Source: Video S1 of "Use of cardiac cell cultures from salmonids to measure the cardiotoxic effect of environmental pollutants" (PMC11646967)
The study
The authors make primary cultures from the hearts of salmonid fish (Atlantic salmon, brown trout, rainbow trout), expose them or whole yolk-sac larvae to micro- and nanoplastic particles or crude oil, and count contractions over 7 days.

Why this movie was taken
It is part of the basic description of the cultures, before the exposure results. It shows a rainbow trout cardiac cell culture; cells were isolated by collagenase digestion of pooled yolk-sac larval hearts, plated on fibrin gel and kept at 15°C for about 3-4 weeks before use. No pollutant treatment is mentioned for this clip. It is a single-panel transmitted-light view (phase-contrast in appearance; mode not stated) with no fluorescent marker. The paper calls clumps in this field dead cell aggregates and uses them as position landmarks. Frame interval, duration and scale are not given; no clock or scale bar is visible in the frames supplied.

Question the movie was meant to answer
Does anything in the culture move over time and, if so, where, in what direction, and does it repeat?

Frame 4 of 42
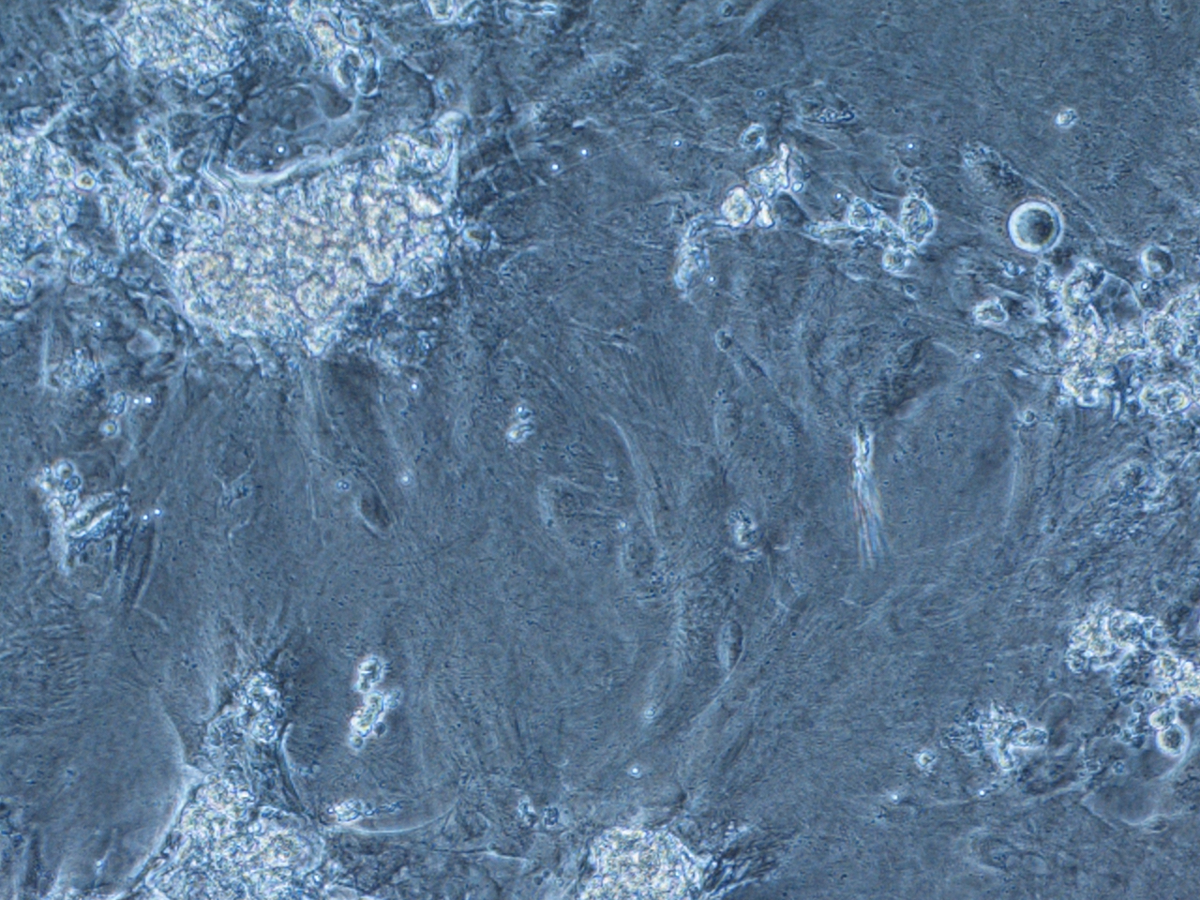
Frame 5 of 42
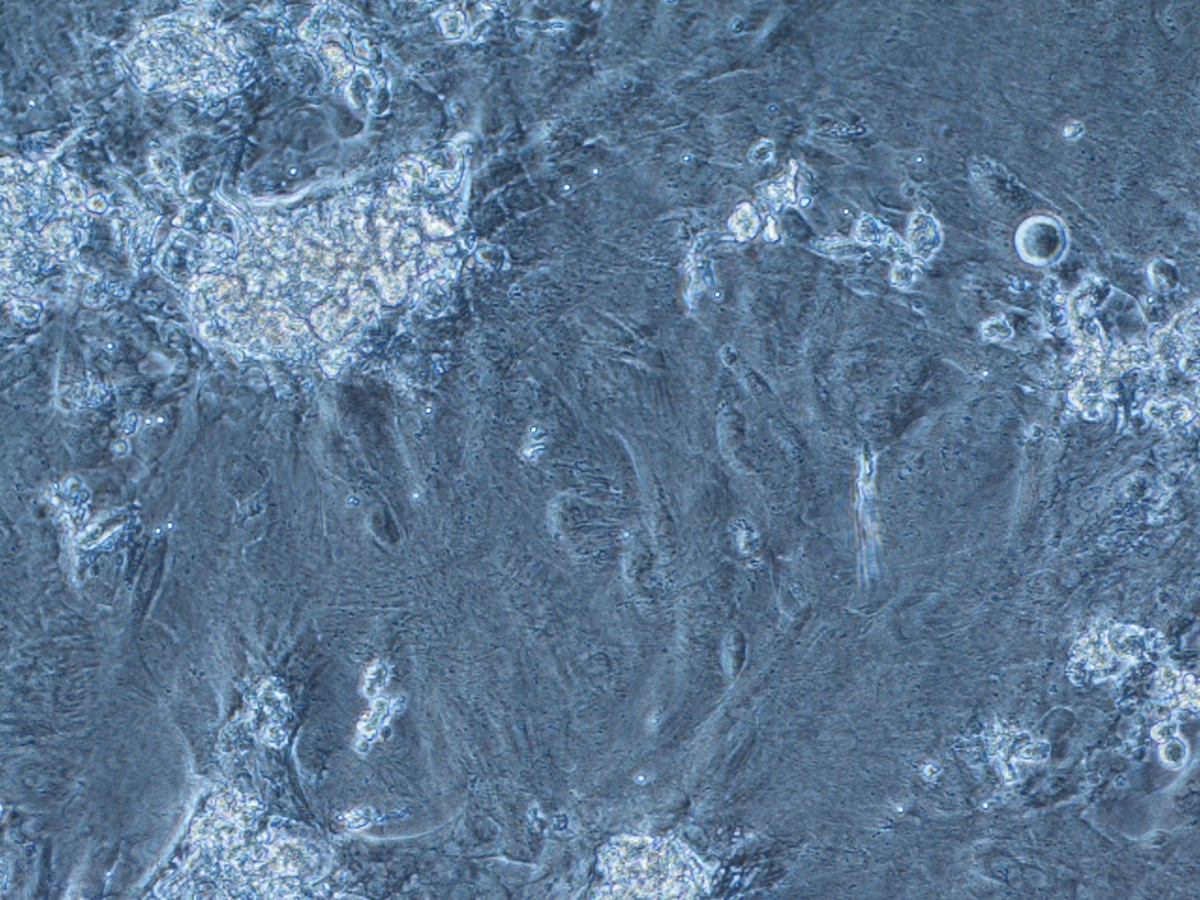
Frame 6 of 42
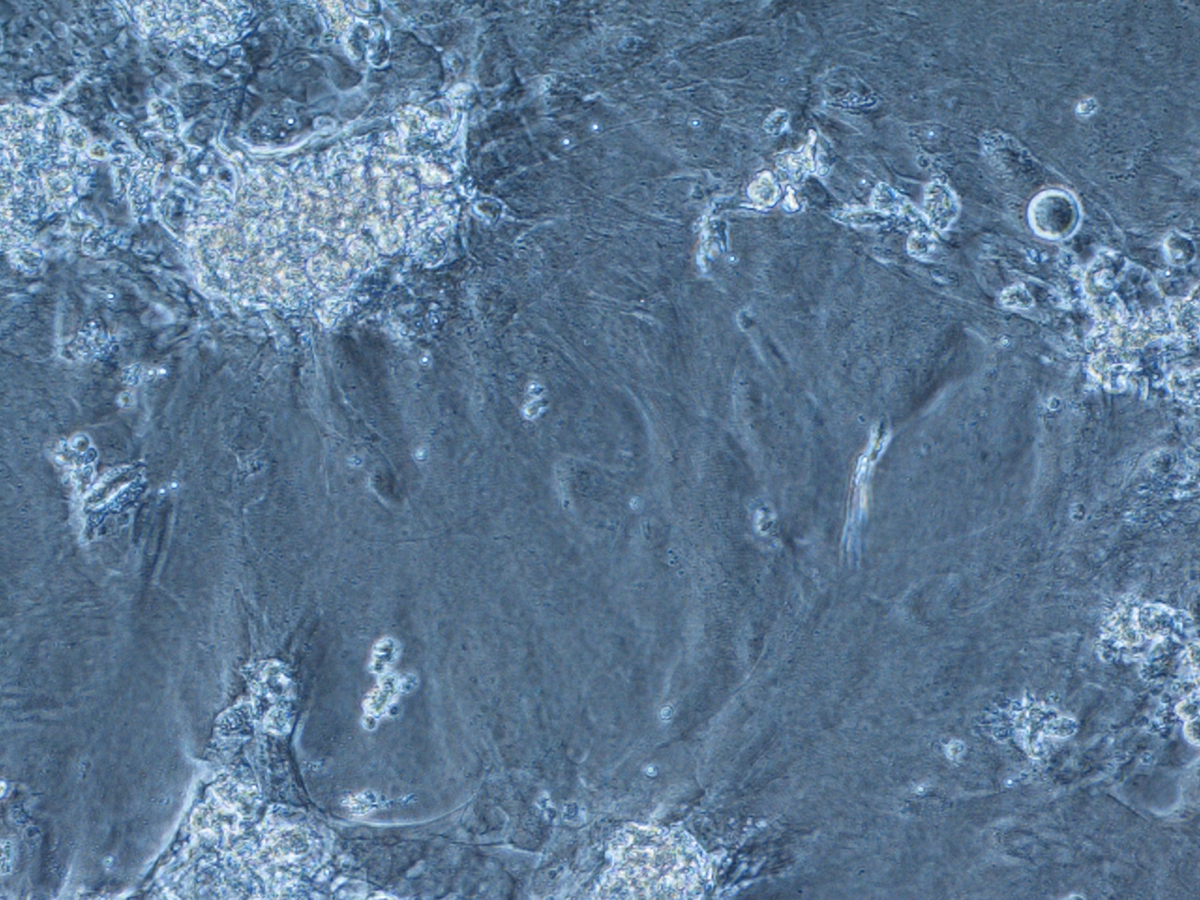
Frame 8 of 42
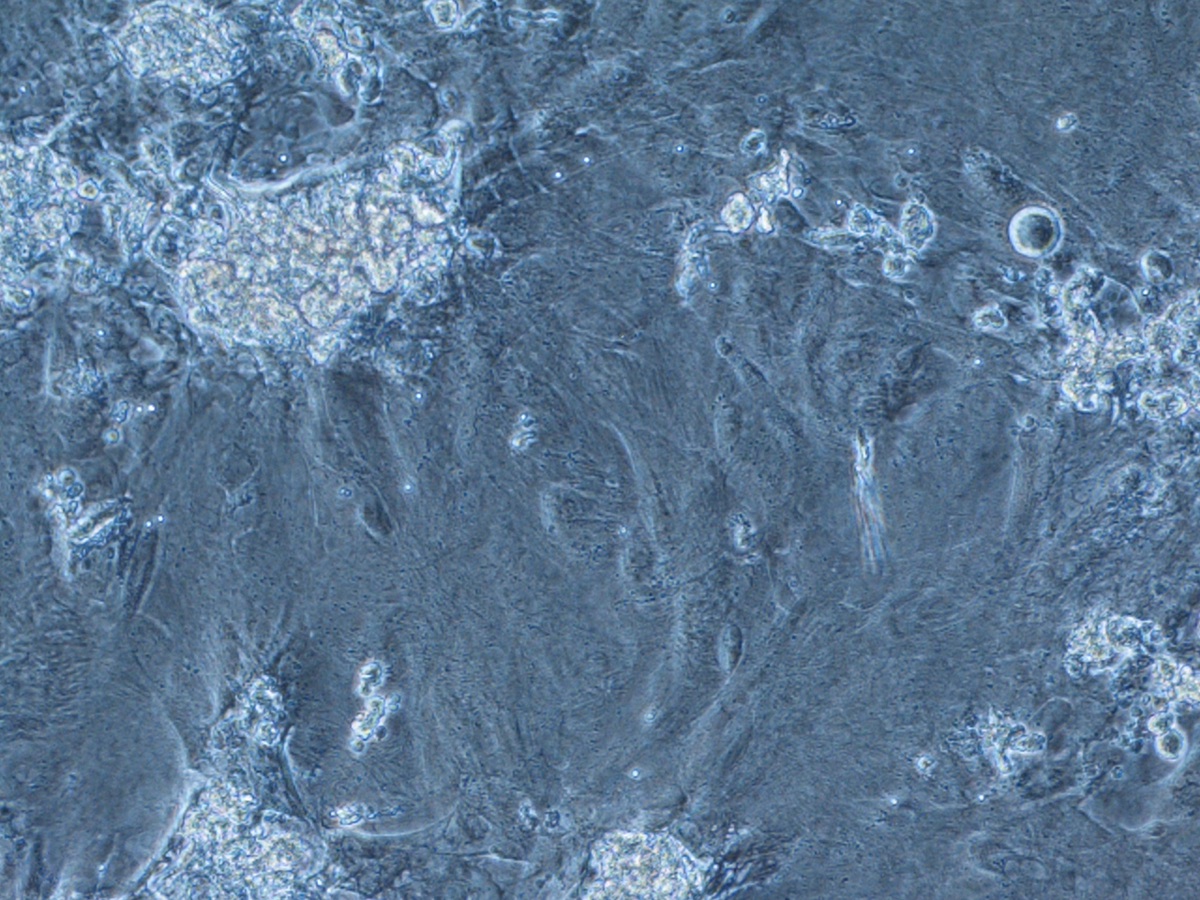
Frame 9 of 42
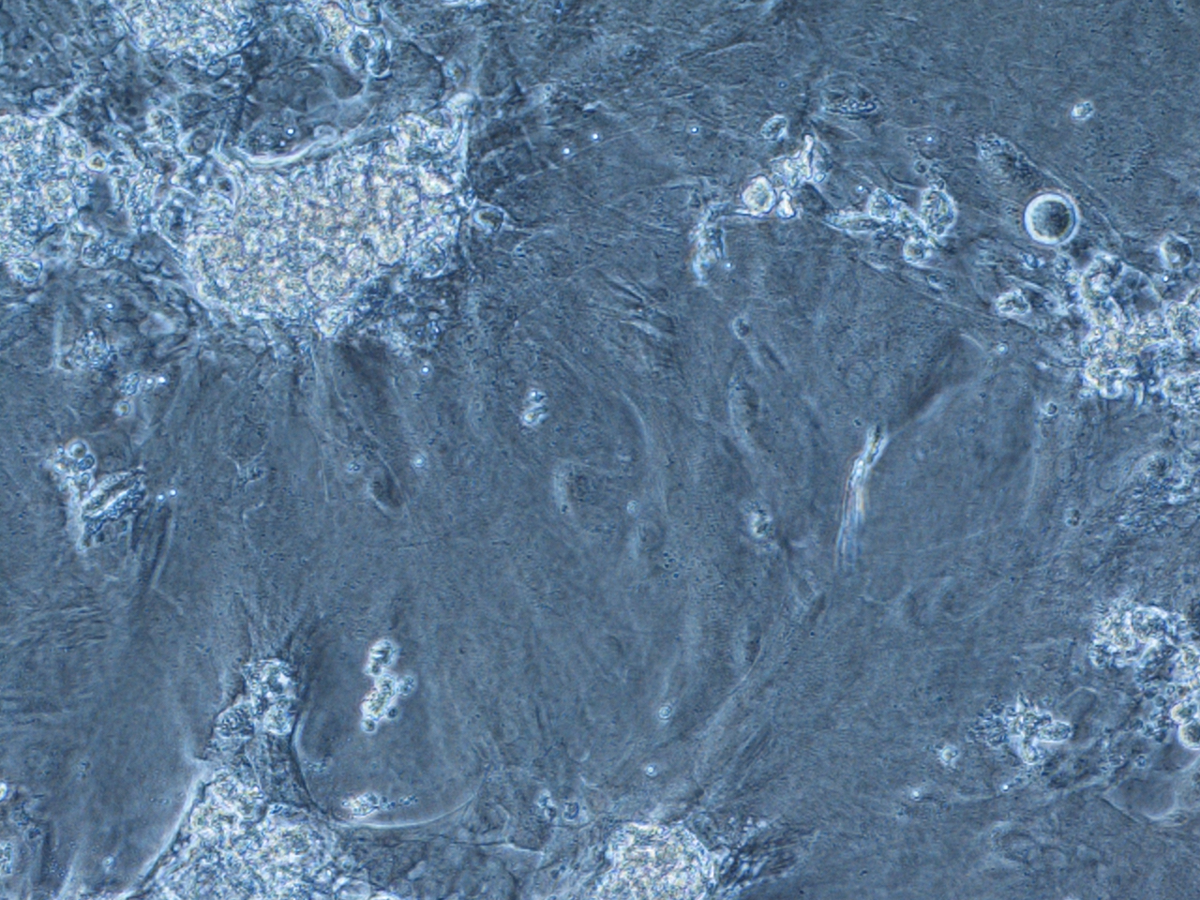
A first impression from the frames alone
Beats come in couplets: two contractions about 4 frames apart, then a pause of about 10 frames. Shown: the notes record shortenings starting at frames 4 and 8, 18 and 22, 32 and 36, with complete rest after each pair. The supplied images show the first pair. Inference: this is a grouped rhythm rather than simple periodic pacing. If the true interval is near one third of the 14-frame cycle, the pattern fits a regular pacemaker with every third beat failing to reach this sheet (3:2 exit or conduction block). The dropped beat would fall near frames 13, 27 and 41. Alternatives are a triggered extra beat coupled to each primary beat, or two foci. The background describes no grouped beating. It also matters for the assay, because contraction counts would depend on whether a couplet is scored as one or two. Limits: there are only three cycles, onsets are known to about one frame, and three 14-frame cycles exactly fill the 42-frame file. Looping must therefore be excluded, although the notes report different beat phases in corresponding frames (4 versus 18, 8/9 versus 22/23).

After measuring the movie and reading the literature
Trout heart-cell sheet beats in pairs
In the one published clip of a trout heart-cell culture, the sheet contracted six times as three close pairs, with pauses between pairs about three times longer than the gap within a pair; why it did so was not tested.

The cause of this rhythm cannot be tested here: there is no voltage, calcium or timed long recording, and no second movie. What can be counted is six contractions of one trout heart-cell sheet, arranged as three of three pairs.

Whole-sheet shortenings begin at frames 4 and 8, 18 and 22, and 32 and 36. Landmarks move 24-37 px on average at the largest sampled point, return to about 1 px within a pair, and to 0.03-0.2 px in the pause. The gap between two dead-cell aggregates shrinks by 5-10% in six of six beats, so this is contraction and not a stage jolt. The file is not looped: frames 14 apart often show different beat phases. Frame spacing is probably uneven, since near-identical frames 4 and 32 are followed by very different ones. Beat times are therefore uncertain by a fraction of a frame, but short intervals (3.2-4.0) and pauses (9.9-11.0) remain far apart.

The proposed cause, a regular pacemaker with every third beat blocked, fits poorly. It requires short intervals of at least 4.67 frames and pauses of at most 9.33; all five intervals fall on the other side. No twitch is seen at the predicted times, though an off-field source would be invisible. A second beat coupled to the first is my leading guess at about 35%. Against it, the short interval varies by about 20%, more than the pauses. Two foci, other block ratios and chance grouping stay open.

One small hint remains. The three frames before second beats are displaced differently from the tail after second beats, and the three frames before first beats carry a different 0.22 px step. Unfinished relaxation explains this equally well.

The paper uses the movie only to show that cultures contract. Figure 2c,d prints a resting and a contracted frame at 6 and 7 sec; my match to frame 32 is approximate, so 4-5 frames per second is a rough inference. The example trace in Figure 3 is evenly spaced. Supplementary table values were not readable. By the paper's rest-contract-rest rule both beats of a pair would probably count; how Myocyter scores them was not tested.

Bursts with pauses are known in rat monolayers and irregular runs in mouse cultures. Ten searches found no trout-culture report of pairs. With three cycles in one culture, this is a modest new case of a known kind of rhythm.

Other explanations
1) Regular pacemaker with 3:2 block (first reader's model), about 10%. It predicts short intervals of at least 4.67 and pauses of at most 9.33 frames. Raw (4 and 10) and fitted values fall on the other side for 3 of 3 short and 2 of 2 long intervals. No twitch at predicted frames 13, 27 and 41 (second differences 0.10, 0.10, 0.03 px). Limits: uneven frame spacing; an off-field or non-contracting source is invisible; in early pause frames the relaxation tail could hide about 0.2 px.
2) Source of about 3.5 frames with two of four beats failing, about 15%. Pause/short ratio 2.5-3.4 fits. No local movement at 14-15 or 29 (0.03-0.06 px), the other predicted times lie in the tail.
3) Two foci or briefly locked parasystole, about 20%. Different lead-ins and variable short interval fit; not tested.
4) Irregular rhythm that grouped by chance, about 20%. Five intervals cannot exclude it.
5) Artefact. Loop excluded. Stage jolt excluded: gap shortens 5-10% in 6 of 6 beats. Lost frames cannot lengthen a pause; to fake short gaps they would have to be lost at one place in all 3 pairs (unlikely; inference), but the file has no timestamps to check.

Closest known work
Nearest opened: PMC4452796 (passages), neonatal rat monolayers with 'occasional pauses between bursts of faster beats' on soft PDMS. Same: grouped spontaneous beating of a sheet. Differs: mammal, occasional, not repeated pairs.
PMC9541716 (passage): murine cultures with runs of short intervals and longer pauses; irregular.
PMC12900431 (passages): phase resetting in human stem-cell spheroids used to explain bigeminy and trigeminy in ECGs.
PMC8802108 (passages): aminophylline raises the frequency of extreme interbeat intervals; drug-induced.
PMC11976189 (passages): same laboratory and trout cultures; no rhythm description in the passages returned.
Not opened, abstract only: PMC6805901 (Myocyter), PMC11381025 (trout coronary ligation and arrhythmia).
Left as new: only that three successive pairs occurred in one larval trout heart-cell culture.

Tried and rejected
Looped file: rejected. Rigid stage movement: rejected. Hidden beats in pauses: none above the tail; the same tracking resolves 0.2 px lead-in steps, but a smaller twitch in the tail would be missed. Plain 3:2 block: disfavoured. First versus second beat strength: not measurable, undersampled. Registration failed once; the first tracking run was capped near 30 px and lost patches at peak, so a 60 px search was used, where some landmarks (filament, lowC) still tracked poorly at peak and were left out of the mean. Exact times of pair 1 fit poorly. My earlier claim of nearly fixed coupling is withdrawn: short intervals vary by about 20%. Ten literature searches, among them fish cultures, bursts, bigeminy and doublets, gave no trout-culture report of pairs.

